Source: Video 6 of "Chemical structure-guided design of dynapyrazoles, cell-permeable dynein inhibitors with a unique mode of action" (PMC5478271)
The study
The authors redesign the ciliobrevins, small molecules that act on the motor protein cytoplasmic dynein, into more rigid compounds, and test the new compounds on purified dynein and in living cells.

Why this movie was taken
It is part of a set on lysosome transport in neurites of CAD cells, a mouse neuron-like cell line that grows neurites in serum-free medium. Lysosome transport in these neurites runs in both directions and depends on kinesins and dynein 1. The cells here were treated with one of the new compounds, dynapyrazole-A (compound 8), at 3.5 µM for 60 min; companion movies show solvent only (0.1% DMSO) and 5 µM. Lysosomes are labelled with LysoTracker Red, added just before filming and shown here in grey (bright spots). Single panel, live fluorescence microscopy at 37 °C, 1 frame per second for 1 min; the printed clock is min:sec, from 00:00 to 01:00. Scale bar 10 µm. The file gives no dose label in the frames; the dose is from the caption.

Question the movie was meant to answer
How do lysosomes in the neurites move, in each direction, in cells treated with this dose of the compound?

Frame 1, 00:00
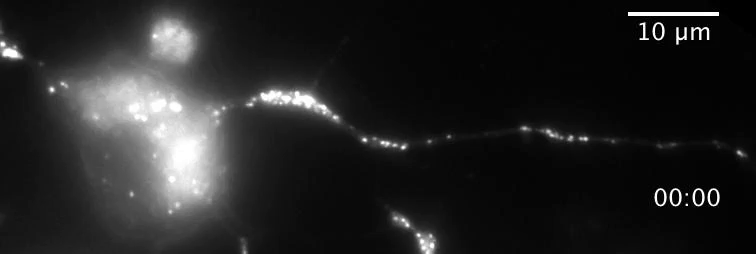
A CAD cell body sends a neurite nearly 60 µm across the field, and the bright spots inside are acidic organelles, mainly lysosomes, that trap LysoTracker. In neurites like this, lysosomes ride microtubules whose plus ends probably point mostly toward the tip. Kinesins would then drive most outward runs and dynein 1 with dynactin most runs toward the soma, and a lysosome carrying both motors can pause or reverse. The ciliobrevin family inhibits dynein's ATPase (PMC4491617). After an hour in 3.5 µM dynapyrazole-A, the question is whether inward runs fail selectively or outward runs falter too, as the two directions are often coupled.

At the start, lysosomes still hold the dye, so their acidity is at least partly preserved. They are unevenly spread: a dense group fills a roughly 9 µm stretch of proximal neurite, smaller groups and single spots are strung along the thinner shaft, and a bright spot lies near the visible far end. Between these, a few much fainter lysosomes sit in the thin shaft. The soma contains large bright bodies, probably clustered or enlarged lysosomes, within a haze that is partly out-of-focus light from its thickness. A few small lysosomes mark the base of this same neurite, between the soma and the dense group, and a second process leaves the opposite side of the soma. The crowding could reflect stalled transport or an ordinary store in a wider segment; one frame cannot show motion or a drug effect.

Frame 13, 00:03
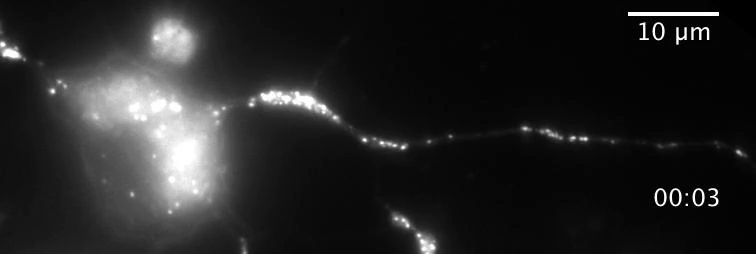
Most lysosomes in this neurite hold their places for these 3 s, but transport has not stopped, because two faint lysosomes travel in opposite directions through otherwise sparse stretches of the thin shaft. One slides toward the soma by about 0.7 µm at roughly 0.2 µm/s. Farther out, another moves toward the tip by nearly 1 µm in about 2 s. Steady one-way movement past stationary neighbours looks motor-driven, so both directions probably keep some working motors: dynein for the inward run and a kinesin for the outward one, if plus ends point outward.

The bright lysosomes behave differently. The spots strung along the shaft, the midshaft groups and the bright lysosome near the far end keep their order, with shifts of at most a few tenths of a micrometre. The packed proximal group is too crowded to rule out movement inside it.

In the process on the other side of the soma, a close pair separates as one member steps outward by about 0.4 µm, and a small lysosome emerges from the bright distal group on its soma-facing side.

Incomplete dynein inhibition would fit this mixture, but three seconds cannot separate a drug effect from ordinary pauses.

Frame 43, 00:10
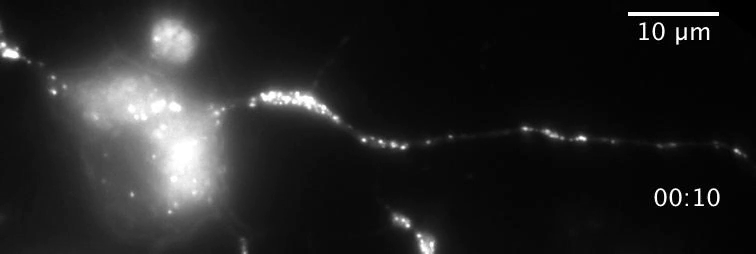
Faint lysosomes keep running both ways along the shaft, so transport in this neurite is sparse, not absent. The inward one continues toward the soma for nearly 2 µm in 7 s, about 0.3 µm/s. The outward one covers another 1.5 µm in 3 s and is lost among the first faint distal group. From about 00:07 a second faint lysosome leaves the inner edge of a midshaft group and sets off toward the soma. Dynein would be expected to drive these inward runs if plus ends point outward, so its inhibition is probably incomplete.

A bright midshaft lysosome also moves. It leaves a dimmer companion and edges outward by roughly 1 µm from its starting place, joining a close pair at little more than 0.1 µm/s. A kinesin working against drag or opposing motors could do this. Overlap does not show fusion.

The proximal spots mostly hold their places, and the bright lysosome near the far end shifts inward by only a few tenths of a micrometre. Across the soma, the lysosome that had left its pair steps outward by about 1 µm in 3 s, then pauses, while the small one farther out creeps inward. Most lysosomes are still parked, and ordinary pausing could contribute to that.

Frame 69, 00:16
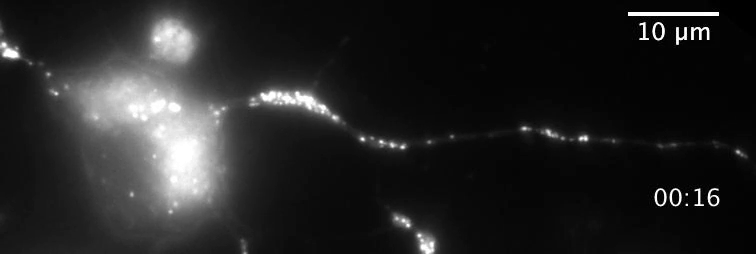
Several faint lysosomes now run at once, most of them toward the soma, while the bright ones stay parked. The leading inward lysosome seems to pass a stationary bright one and travels about 3.5 µm in these 6 s, near 0.6 µm/s, although its identity is inferred while the bright spot hides it. The second follows from the midshaft group, covering about 1.6 µm at 0.3 µm/s. Outward transport continues too: a faint lysosome emerges beyond the first distal group and moves about 1 µm toward the tip. It may be the earlier outward traveller, hidden meanwhile by that group. On the proximal shaft, another small lysosome slips inward by 0.7 µm.

Moving lysosomes that get past parked ones show that the track is still passable, so a blocked or broken shaft is unlikely to explain the parking. The midshaft lysosomes that had come together appear as two spots roughly half a micrometre apart, which gives no sign of lasting fusion.

Across the soma, the outward-going lysosome adds about 0.6 µm, and a bright spot stretches, as two overlapping lysosomes would.

Inward runs therefore persist after an hour in the compound. That fits partial dynein inhibition, but does not show how many runs have been lost.

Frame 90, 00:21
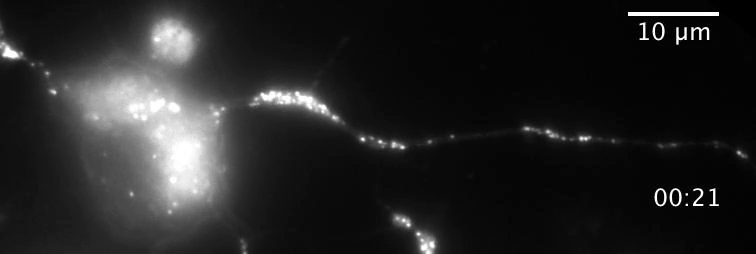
Transport continues in both directions along the thin shaft, carried by faint lysosomes. The outward one crosses the gap between the two faint distal groups, about 2 µm in 5 s or 0.4 µm/s. The second inward lysosome covers another 1.3 µm toward the soma, and the leader, reappearing past another bright spot, slows. A third lysosome separates from the inner edge of a midshaft group and moves inward by about 1.2 µm toward the next bright spot, and a dim one farther out slips inward by 0.7 µm. These speeds match motor-driven movement, probably dynein inward and a kinesin outward.

The bright lysosomes mostly stay. Midshaft, a small lysosome now resolves about half a micrometre outward of the pair, so at least three are present. Both faint distal groups keep their own shape, the bright lysosome near the far end only jitters, and the proximal pack keeps its outline, though exchanges inside it would be hidden.

Across the soma, lysosomes pause apart from slight creeping.

The contrast between running and parked lysosomes suggests that many organelles lack engaged motors or are held by tethers or crowding, while a minority remain free to move. This single cell cannot show how much of the parking is due to the compound.

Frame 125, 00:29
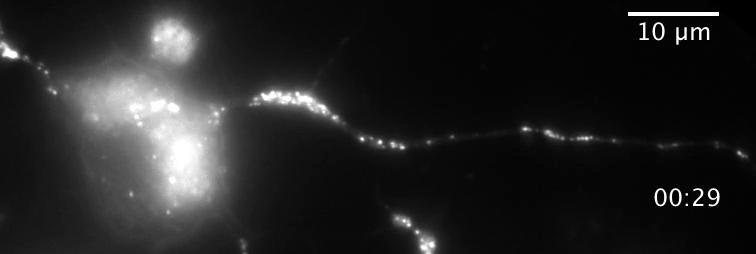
The running lysosomes slow, pause or reverse over these 8 s, which shows how bidirectional transport is being cut into short bouts. The second inward lysosome turns and moves outward by about 0.6 µm, then goes back toward the soma by nearly 1 µm and stops. Such a reversal suggests that opposing motors are still attached to the same organelle, although a slack tether could contribute. The leading inward lysosome stays parked in the shaft. The outward one creeps a final micrometre or so and joins the outer faint distal group.

Midshaft, the bright cluster spreads into a row of at least four small lysosomes, each within a fraction of a micrometre of its neighbour. That gives no sign that the earlier meeting ended in fusion. The lysosomes along the proximal shaft and the packed store near the soma stay in place.

Across the soma, a small lysosome moves inward by about 0.9 µm, and two overlapping ones begin to part.

During this interval, interrupted runs and pausing dominate in both directions. Partial dynein inhibition could give this, with inward runs ending early and outward runs losing their partner motor, but crowding, tethers and ordinary pauses remain possible.

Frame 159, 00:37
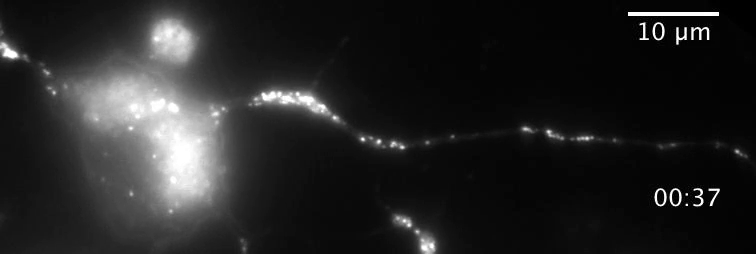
Inward transport resumes in part of the neurite, so the pauses were not permanent. A lysosome leaves the inner edge of a midshaft group and moves toward the soma by about 1.5 µm in 7 s, until it reaches the next bright spot. Nearer the soma, the parked leader first steps outward by about 0.8 µm, then turns inward and covers more than a micrometre at roughly 0.2 µm/s. Dynein probably pulls these inward moves, and the outward step suggests a kinesin is still attached. The lysosome that reversed earlier stays parked.

The midshaft row, the faint distal groups and the spots along the proximal shaft hold their order and spacing. Near the visible far end, the trailing signal of the bright lysosome resolves into separate spots while the brightest member edges inward by about 0.3 µm, which loose confinement could explain.

Across the soma, the small inward-moving lysosome reaches a stationary one and pauses beside it.

In the soma, a small lysosome beside the bright cluster shifts about 1.2 µm in 4 s, then rests. Short movements therefore persist there as well, probably by residual motor activity, which fits incomplete inhibition.

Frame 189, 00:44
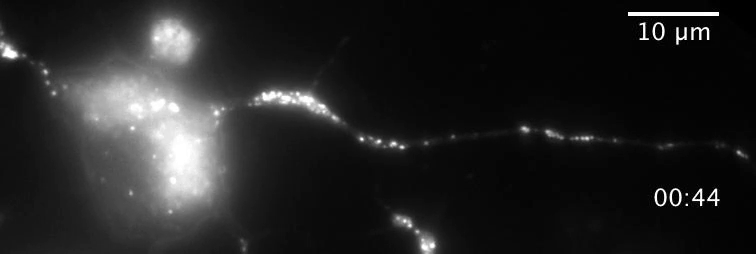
Runs become rare again over these 7 s: the inward lysosome nearest the soma covers its last few tenths of a micrometre and merges visually with the spots on the proximal shaft, and no other lysosome in the long neurite makes a clear run. The proximal store and the spots along the shaft keep their order, and the inner member of the midshaft row slips slightly inward.

Near the visible far end, the brightest lysosome moves back outward by about 0.2 to 0.3 µm, undoing most of its earlier inward shift. This looks like a lysosome jiggling on a loose tether or held by weakly engaged motors. Just inward, the outer member of the faint distal group drifts outward by about 0.4 µm, and in the group before it one member shifts inward by about 0.3 µm. Such slow, opposite drifts among neighbours do not need a long motor-driven run.

Across the soma, one lysosome moves outward by about 0.7 µm, mostly near the end of the interval.

After 44 s, parking is the usual state and runs are the exception, in both directions. Reduced motor engagement would fit, but tethering or crowding is not excluded.

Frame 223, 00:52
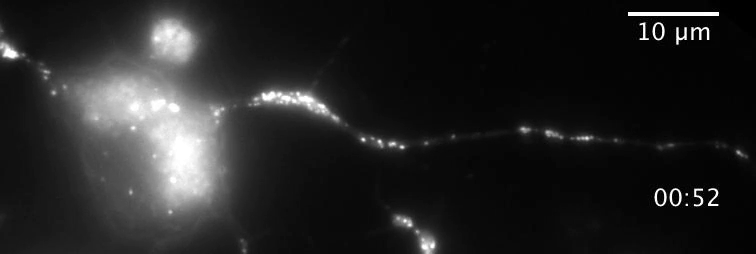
Lysosomes in the long neurite pass through a lull, with no clear run toward the tip or the soma for these 8 s. The lysosomes that ran earlier stay parked or hidden beside bright ones, the proximal store and shaft spots keep their order, and the midshaft row and faint distal groups barely change. At the base of the neurite, a small faint lysosome between the soma and the store drifts outward by about 0.4 µm, too slowly to assign to a motor.

Near the visible far end, the brightest lysosome edges inward by 0.1 to 0.3 µm, then returns most of the way while its dim neighbours stay close. A second reversal on this scale supports confinement over slow directed transport, although weak, opposing motor pulls could look the same. In the process across the soma, one small lysosome moves about half a micrometre outward to sit beside its neighbours.

Because runs occurred earlier, this silence shows how infrequent they are here and does not mean that the motors have failed completely. Partial loss of dynein, with kinesin runs reduced through coupling between the motors, could explain such sparse bidirectional movement, but the movie does not test that link.

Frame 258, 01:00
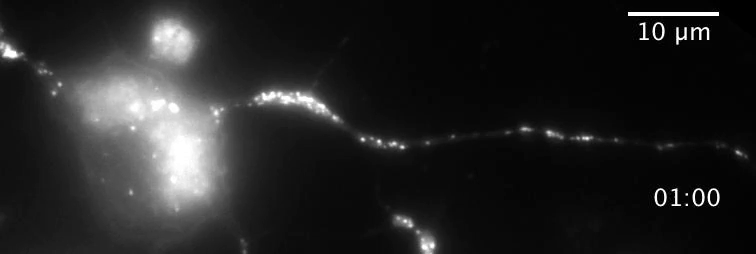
Inward transport starts once more before the minute ends: a lysosome detaches from a bright midshaft spot and moves toward the soma by about 1.5 µm in 7 s, near 0.2 µm/s, into an empty stretch of shaft. It may be the one that reached this spot earlier, now released from a pause of some 15 s. At the neurite's base, a faint lysosome moves outward by about 0.8 µm and then turns partly back, another sign that motors of both kinds may still act.

Most lysosomes stay parked. The proximal store, midshaft row and distal groups hold their order, and the brightest lysosome near the far end barely shifts.

Across the soma, a lysosome near the base of the process shifts about 0.6 µm outward, and farther along one moves outward by nearly 1 µm.

Lysosomes still hold LysoTracker, so a general loss of acidity is unlikely to explain the parking. Ciliobrevin D reduced lysosome transport both ways along axons, through motor interdependence or off-target effects (PMC4491617), and either could act here. Inward runs survive, so any block of dynein is incomplete at this dose. This is one cell, without its pre-drug behaviour, so the compound's share of the parking cannot be judged from it alone.

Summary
In a CAD neurite, lysosomes ride microtubules whose plus ends probably point mostly toward the tip, so kinesins would drive most outward runs and dynein 1 most inward ones. Here, after treatment with dynapyrazole-A, lysosomes still hold LysoTracker. Most of them, especially the bright ones and the packed proximal store, stay parked from 00:00 to 01:00, but a minority of mainly faint lysosomes still run both ways.

One faint lysosome travels about 7.7 µm toward the soma by 00:23, and a second about 3.6 µm between 00:07 and 00:21 before reversing and stopping. Shorter inward runs begin near 00:16, 00:30 and 00:54. An outward lysosome covers 2.4 µm by 00:06, and one that may be the same covers about 4 µm from 00:12 to 00:28. Most runs go at 0.2 to 0.6 µm/s and end in pauses. The lull from 00:44 to 00:52 shows how sparse they are.

In the process across the soma, one lysosome moves about 2 µm outward by 00:21, mostly before 00:06, while another moves about 2.6 µm inward between 00:03 and 00:32.

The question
Largely answered for this cell. Movement is sparse in both directions but lost in neither. In the long neurite, inward runs are at least as common as outward ones, so there is no selective inward failure. Best evidence is the shaft between the proximal row and midshaft from 00:00 to 00:21, the distal gap from 00:12 to 00:28, and midshaft from 00:54.

The companion movies support a graded effect. In the solvent cell many lysosomes, bright ones included, run both ways at roughly 0.2 to 0.7 µm/s; in the 5 µM cell nearly all are still. Over 30 s, the pattern of lysosomes along the neurite matches itself moderately in solvent (correlation about 0.4), well here (0.8) and almost fully at 5 µM (0.9). This is one cell per condition, without pre-drug behaviour, and tracks that pass bright spots rely on inferred identity.

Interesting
1. Surviving runs are about as fast as runs in the solvent cell, but fewer. The compound may reduce how often motors engage more than how fast an engaged team moves. I am fairly sure of the sparseness, less of the cause. Tracking many cells across doses, with run frequency and speed scored separately, would test it.

2. Faint lysosomes run past bright parked ones, so the track is passable. The faint ones may be smaller and easier for a few working motors to pull, or carry different motors. The contrast is clear, its reason a guess. Pairing lysosome size with motor labelling on the same organelles would separate these.

3. Inward runs persist, and single lysosomes reverse, so dynein is probably only partly inhibited and both motors may stay attached. Outward transport falling too would fit motor coupling, as considered for ciliobrevin D, whose off-target effects are also possible (PMC4491617). Testing kinesin recruited artificially to lysosomes, with and without the compound, would show whether outward movement fails without dynein's involvement.

